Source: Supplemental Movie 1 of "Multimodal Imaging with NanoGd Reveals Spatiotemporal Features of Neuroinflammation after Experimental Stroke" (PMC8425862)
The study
The authors give mice a permanent occlusion of the middle cerebral artery (ischemic stroke), inject a gadolinium nanoparticle, NanoGd, intravenously one day later, and follow it and brain immune cells by MRI and intravital two-photon microscopy.

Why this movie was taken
It belongs to a set covering three cortical sites (extralesional area, border zone, ischemic core); the text assigns Movies 1 and 2 to the extralesional area, the site furthest from the lesion. The imaging day (day 1 or 2 after occlusion, about 8 or 28 h after injection) is not stated for this file. Anaesthetised CX3CR1-GFP/+ mouse, imaged through thinned skull. Green: CX3CR1-GFP/+ cells (microglia and monocyte-derived macrophages). Red: fluorophore on NanoGd. Single merged panel, 2D time-lapse from drift-corrected stacks taken about every minute at 50-150 µm depth; field about 420 µm wide; scale bar length not given. Arrows and arrowheads are the authors' annotations.

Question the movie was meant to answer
What do the GFP cells look like at this site, do they move, and where is NanoGd relative to them?

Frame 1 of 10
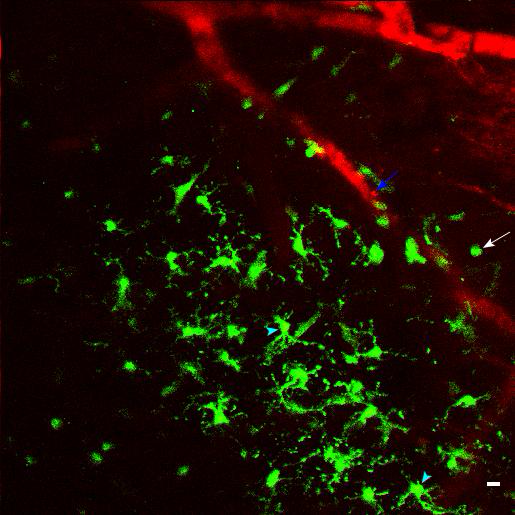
This is cortex far from the infarct, where resident microglia share the tissue with blood vessels and any recruited myeloid cells. CX3CR1-driven GFP marks both microglia and monocyte-derived macrophages, so shape and motility must help separate them. In healthy cortex, microglial somata stay put while their fine processes continually extend and retract, sampling their surroundings; after injury they can retract and thicken these processes, and blood monocytes can enter.

Here most GFP cells in the parenchyma look like microglia: small somata carry branched processes, as in the two arrowheaded cells, and are spaced out as if each holds its own territory. Some have stouter, shorter arbors, which could mean mild activation or branches lying outside the imaged depth. A few compact cells without visible processes, including the white-arrowed one, and several cells lying along the vessel are probably monocytes or perivascular macrophages, though shape alone cannot settle this.

NanoGd fills the branching vessels, so particles still circulate hours after injection, while the tissue around the microglia stays largely dark, giving no sign of widespread leakage. Overlap with GFP is confined mainly to cells at the vessel, where uptake and simple superposition look alike. The coming frames test which cells move, and whether NanoGd travels with them.

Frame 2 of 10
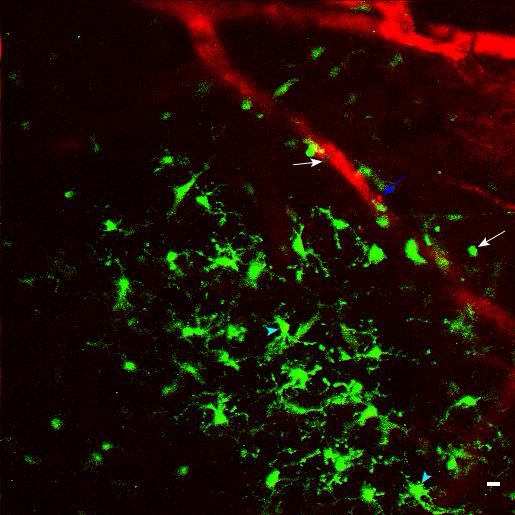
The resident microglia hold their territories while a few compact cells near the vessel begin to move. Both arrowheaded somata stay in place, and although their finest branches look different, those changes are hard to separate from flicker or small focus shifts.

The round, white-arrowed cell has shifted a couple of micrometres toward the vessel and changed outline slightly, while nearby microglia did not shift with it. That favours a motile, probably monocyte-derived cell, though one small step is weak evidence. A second white arrow now marks a faint GFP patch on the vessel, next to a brighter GFP cell; nothing was there before, so a cell may be entering the imaged depth.

At the vessel edge, a compact NanoGd-bright spot without clear GFP, marked by the blue arrow, has advanced about 6 µm along the wall. Free particles in flowing blood would be swept away far faster, so this is probably NanoGd carried by a GFP-negative cell, perhaps a crawling leukocyte. An unmarked GFP-negative NanoGd spot also lies away from the vessel between two branched GFP cells, about 10 µm from where a similar spot touched one of them before. It could be a second carrier, in tissue or in an unfilled capillary. NanoGd otherwise does not build up around microglia.

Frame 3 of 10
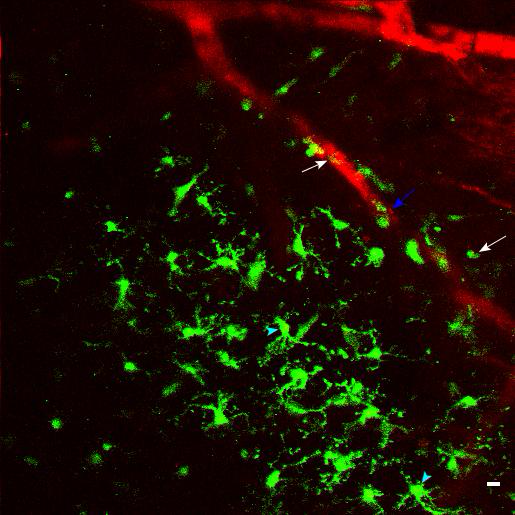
Leukocyte-like cells keep crawling along the vessel while the microglia hold their positions. The blue-arrowed NanoGd spot has gone roughly 15 µm further along the wall, past the first of two GFP cells that stayed put, so its NanoGd does not belong to that cell. If these frames are about a minute apart, this fits intravascular leukocyte crawling in other tissues and strengthens the idea of a GFP-negative carrier, possibly a neutrophil. The spot is fainter now, so it may be leaving focus.

On the same vessel, the GFP patch followed by the other white arrow is now clearer and about 7 µm further along, separate from a GFP cell that stayed in place. This is probably a crawling monocyte, but with plasma NanoGd around it, uptake remains unproven.

The GFP-negative NanoGd spot away from the vessel has also moved, by about 8 µm, passing between the fine processes of two branched GFP cells. Two similar steps make a carrier cell more likely than noise, but whether it is in tissue or in a narrow capillary can't be told.

The compact cell outside the vessel barely advances but changes from round to lobed, suggesting amoeboid probing. The arrowheaded microglial somata are unmoved, and their fine tips still change too little to distinguish surveillance from flicker.

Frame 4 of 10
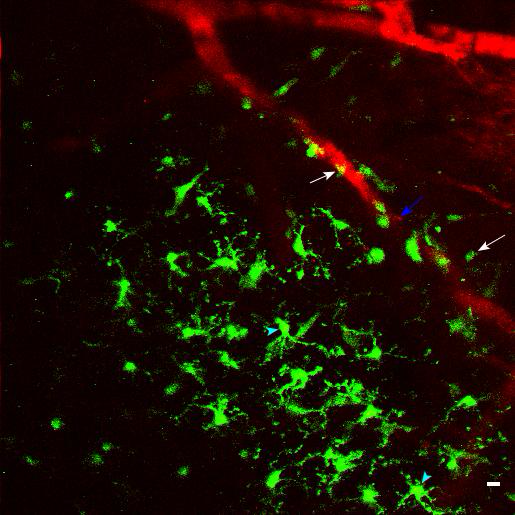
Crawling at the vessel now looks sustained. The GFP-positive cell followed by the second white arrow advances about another 9 µm in the same direction, leaving behind the GFP cell that stayed put. At roughly one frame per minute, this matches patrolling monocytes in kidney and mesenteric venules, about 9 µm/min (PMC5742122), and is far too slow for a cell carried by blood flow. The cell is probably a monocyte gripping the vessel wall. Its NanoGd overlap persists, but NanoGd-filled plasma would give the same result.

The blue-arrowed NanoGd signal continues several micrometres beyond the two stationary GFP cells, but it is now so faint and diffuse that its carrier is hard to outline; the cell may be leaving the focal plane.

Away from the vessel, the GFP-negative NanoGd spot advances about another 8 µm to the edge of a compact branched GFP cell and dims. Two more such spots appear among microglial processes nearby. They could be carrier cells or particles passing through capillaries; none overlaps GFP clearly enough to suggest uptake.

The white-arrowed cell outside the vessel loses its lobed outline with almost no net movement, consistent with probing in place. Microglial somata remain anchored. Some process outlines differ, but not by enough to show surveillance.

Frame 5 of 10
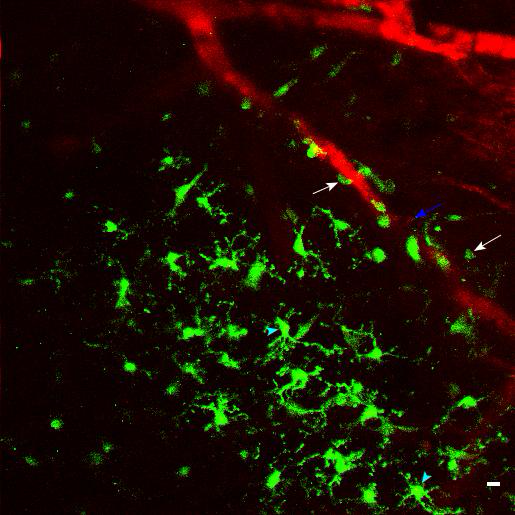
The crawling GFP cell at the vessel, probably a monocyte, continues along it by roughly another 9 µm, keeping the same pace and direction. Most of its body now lies just outside the NanoGd-lit lumen, with NanoGd overlap only along the side facing the lumen. Since its NanoGd signal did not travel with it, the earlier overlap was probably mostly surrounding plasma, which weakens the case for uptake, although a small load below detection remains possible. The cell may be flattened against the inner wall, starting to cross it, or crawling on its outer side; a flat projection cannot distinguish these.

The blue-arrowed carrier is nearly lost: only a faint wisp of NanoGd remains about 9 µm further on, so its path now rests largely on the annotation. The NanoGd spots away from the vessel are no longer detected, having left the imaged depth or dispersed.

The white-arrowed cell outside the vessel stays almost in place. Microglial somata remain fixed while fine branches around several look rearranged, compatible with surveillance but also with slight refocusing, and they still show no NanoGd build-up.

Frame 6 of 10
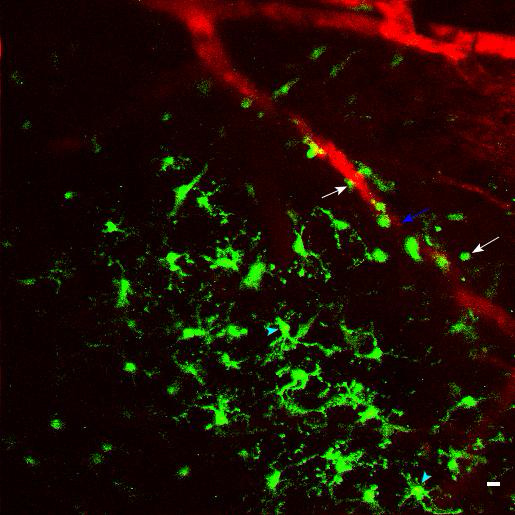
The probable monocyte at the vessel wall keeps crawling in the same direction, by about 6 µm. Only a small GFP body is now visible along the lumen's edge, so it may be flattening or leaving focus; nothing shows it crossing the wall.

The blue-arrowed NanoGd signal no longer fits steady forward crawling. The annotation now falls about 10 µm back, closer to the second of the two stationary GFP cells. A leukocyte can reverse on endothelium, but the signal is barely distinct from faint plasma NanoGd, so the previous step's advance is doubtful.

Outside the vessel, the white-arrowed cell becomes rounder and brighter, moving about 3 µm toward the vessel. This fits amoeboid contraction, with refocusing probably adding to the brightness.

Microglial somata stay anchored. Near the vessel, a compact GFP cell that has carried fine processes since the start, and so is probably a microglia, shows them more sharply, and the beaded branches between it and its branched neighbour are rearranged but not lost. The upper arrowheaded cell's long branch is shorter at its far end. All of this could be surveillance or focus changes. NanoGd still does not accumulate around them.

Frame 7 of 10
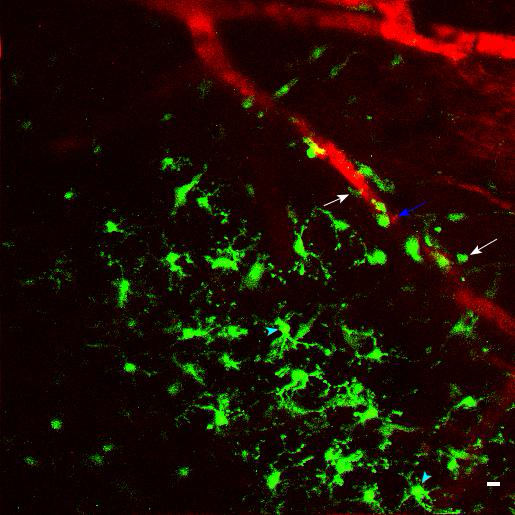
The probable monocyte keeps crawling along the vessel wall in the same direction, by about another 7 µm. Its GFP is now only a faint smear at the lumen's edge, so it may be flattening or slipping out of focus, and nothing shows it leaving the vessel.

The blue-arrowed NanoGd becomes distinct again as a compact patch beside the stationary GFP cell, a few micrometres further back. A GFP-negative leukocyte could have reversed and come back into focus, but NanoGd plasma in that stretch of lumen could look the same, so sustained crawling by one carrier is not established.

Outside the vessel, the white-arrowed cell edges about 3 µm closer to it and loses some roundness, continuing its slow approach.

The upper arrowheaded microglia keeps its soma fixed while the stretch beyond a bulb on its long branch fades. This could be retraction during surveillance, though a shift in depth would also hide it. Microglia still accumulate no visible NanoGd.

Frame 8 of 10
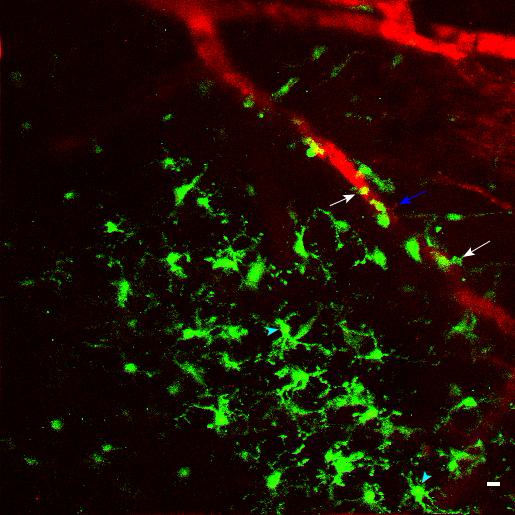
The probable monocyte at the vessel keeps its direction but slows a little, advancing about 5 µm. It reappears as a compact GFP body within the outline of the NanoGd-filled lumen, leaving only a small GFP remnant outside it, so its earlier dimming was probably a passing change in focus or flattening, not exit from the vessel. NanoGd overlap returns where the cell lies over bright plasma, which again fits superposition at least as well as uptake.

The white-arrowed cell outside moves about 5 µm and now meets the GFP-positive area at the vessel edge, losing its separate, rounded outline. This is its clearest step toward the vessel and supports amoeboid motility, but whether it adheres to the wall or only overlaps it in projection is unclear.

The blue-arrowed signal has dissolved into faint patches beside the two stationary GFP cells, further weakening the case for one tracked carrier.

Microglial somata stay anchored. The upper arrowheaded cell's branch bulb is still in place, so its retraction has not continued. Above it, a bulbous branch tip of another microglia shrinks while small GFP beads now span part of the gap toward a neighbouring cell. NanoGd still does not visibly accumulate in these cells.

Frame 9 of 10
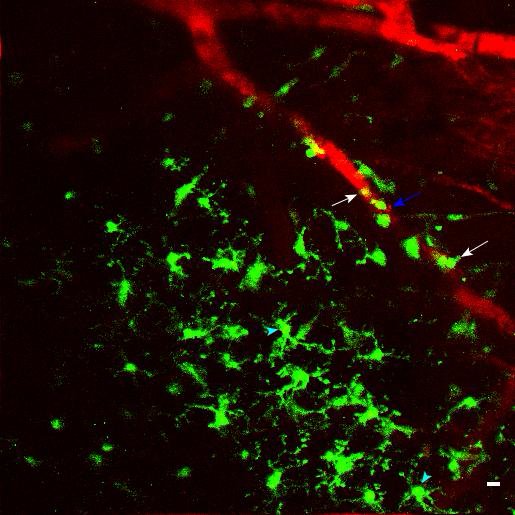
The probable monocyte at the vessel slows further, advancing only about 3 µm after earlier steps of 5 to 9 µm, and now sits just short of the two stationary GFP cells ahead. It may be pausing on the endothelium or meeting an obstacle in a narrow lumen; one interval cannot separate these. The gap between those two rounded cells is clear again.

Beside them a small NanoGd spot is distinct again at the blue arrow. This could be the GFP-negative carrier returning to focus or just plasma beside the cells, so its identity stays open.

The white-arrowed cell outside advances about another 4 µm. Its body now presses against the GFP area at the wall as a rounded lobe, and the point left behind at the arrow looks like a trailing tail. This fits a cell crawling front-first onto the vessel, although overlap in projection remains possible.

Microglial somata stay anchored, but branch remodelling is now clearer. The upper arrowheaded cell's long branch has a new hook, several micrometres long, rising from its end bulb. Above it, the neighbouring microglia's shrunken bulb is gone and a nearly continuous beaded process spans the gap to the next cell. Such local changes favour surveillance over a uniform focus shift. NanoGd still does not visibly accumulate in them.

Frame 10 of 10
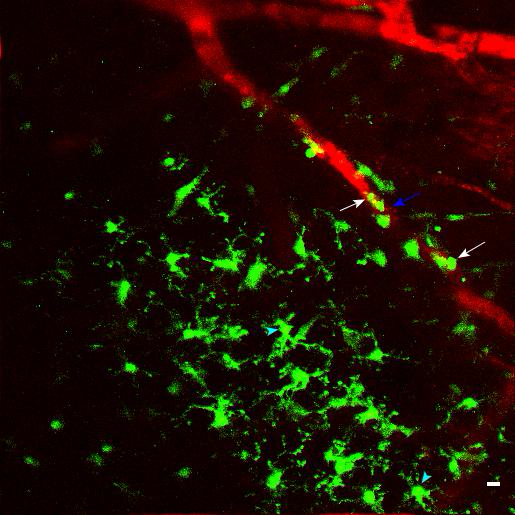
The probable monocyte at the vessel resumes crawling, advancing about 5 µm until it abuts the first of the two stationary GFP cells ahead. Its slowdown was therefore brief, and the cell hadn't yet met an obstacle when it paused. NanoGd overlap persists only where these cells lie against plasma, and the blue-arrowed spot fades again, so neither uptake nor a GFP-negative carrier is established there.

The other white-arrowed cell pulls in its trailing point and rounds up against the vessel-associated GFP area. It has therefore remained a separate cell, probably in contact with the wall or its neighbour, with no crossing shown.

Microglial somata stay anchored while their arbors change. The upper arrowheaded cell's branch has lost its hook, and its tip now turns the opposite way, whereas the process bridging two microglia above it persists. A lasting change beside a one-minute reversal favours surveillance over a uniform focus shift, though local depth changes remain possible. Throughout, sustained movement of GFP cell bodies was confined to compact cells at or near the vessel. NanoGd stayed largely vascular without visibly accumulating in microglia, apart from a few small GFP-negative spots in the tissue during the early frames.

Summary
In cortex far from the infarct, resident microglia hold fixed territories and reach neighbouring tissue with their processes, while compact leukocyte-like cells move at or near the vessels. If frames are about one minute apart, the movie covers about nine minutes. Microglial somata, including both arrowheaded cells, stay anchored apart from a 2-3 µm drift broadly shared with the surrounding tissue. Some branches change locally, most clearly in frames 8-10, which favours surveillance, though local focus shifts could contribute.

A GFP cell, probably a monocyte, crawls along the vessel for roughly 48 µm between frames 2 and 10, about 6 µm/min. It slows in frame 9, then reaches two stationary GFP cells in frame 10. This pace suggests grip on the vessel wall, not carriage by blood, and is somewhat below the roughly 9-17 µm/min reported for patrolling monocytes in other microvessels (PMC5742122). In frames 5-7 its body lies mostly just outside the NanoGd-lit lumen, so crawling on the outer wall is not excluded. A second compact cell moves about 21 µm toward the vessel, meeting its GFP-positive edge in frame 8 and rounding up against it by frame 10. NanoGd stays mainly vascular, with no visible build-up inside microglia; a few small GFP-negative NanoGd spots lie away from the vessel in frames 1-4.

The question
The movie answers partly. Shape and movement are fairly clear: most parenchymal GFP cells are branched with fixed somata (frames 1-10), while a few compact cells move, one along the vessel (frames 2-10) and one toward it (frames 1-10). GFP cannot prove which are monocytes. NanoGd's broad location is also clear: it fills vessels and does not visibly accumulate in parenchymal microglia. Uptake is unresolved. Overlap with GFP occurs beside NanoGd-filled plasma, and the crawling cell shows little NanoGd of its own in frames 5-7. The blue-arrowed spot suggests a GFP-negative carrier in frames 1-3, but becomes ambiguous from frame 4.

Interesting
First, an unmarked GFP-negative NanoGd spot moves 8-10 µm per frame among microglial processes in frames 1-4, then disappears. Similar GFP-negative spots lie in the tissue of Movie 3 of this set, where blue arrows mark them. It could be a neutrophil carrying NanoGd, since neutrophils migrate through inflamed brain tissue in other work (PMC7753044), or a cell in an unfilled capillary. I am fairly sure of the movement in frames 2-4, not of the carrier. A neutrophil reporter with an endothelial label would tell.

Second, the compact cell outside the vessel approaches it, the opposite of simple entry into tissue. It could be a perivascular macrophage, a monocyte following a vessel cue, or a cell crawling inside an unfilled capillary. The movement is well supported; its meaning is not. Three-dimensional tracking with an endothelial label and a CCR2 reporter would distinguish these.

Third, the crawling cell ends against two stationary GFP cells, where the vessel's NanoGd signal weakens. Obstruction by the crawling cell is unlikely: the weakening is already there in frame 1. Movie 2, which appears to show the same vessel, has a similar pair and a similar dim stretch, so the pair may be resident vessel-associated cells and the vessel probably dips out of the imaged depth. Line scans of red-cell velocity and full z-stacks would test this.

Fourth, microglial branches remodel within a minute or two. A bulbous tip disappears over frames 7-9 as a beaded process comes to span the gap to a neighbouring cell, while the upper arrowheaded cell's branch grows a hook in frame 9 that is gone in frame 10. I am moderately confident this is surveillance. The apparent loss of the lower arrowheaded cell's long branch is not good evidence of retraction, because that branch runs along the border of the field and the tissue drifts outward. Full z-stacks with a fixed structural label would tell.

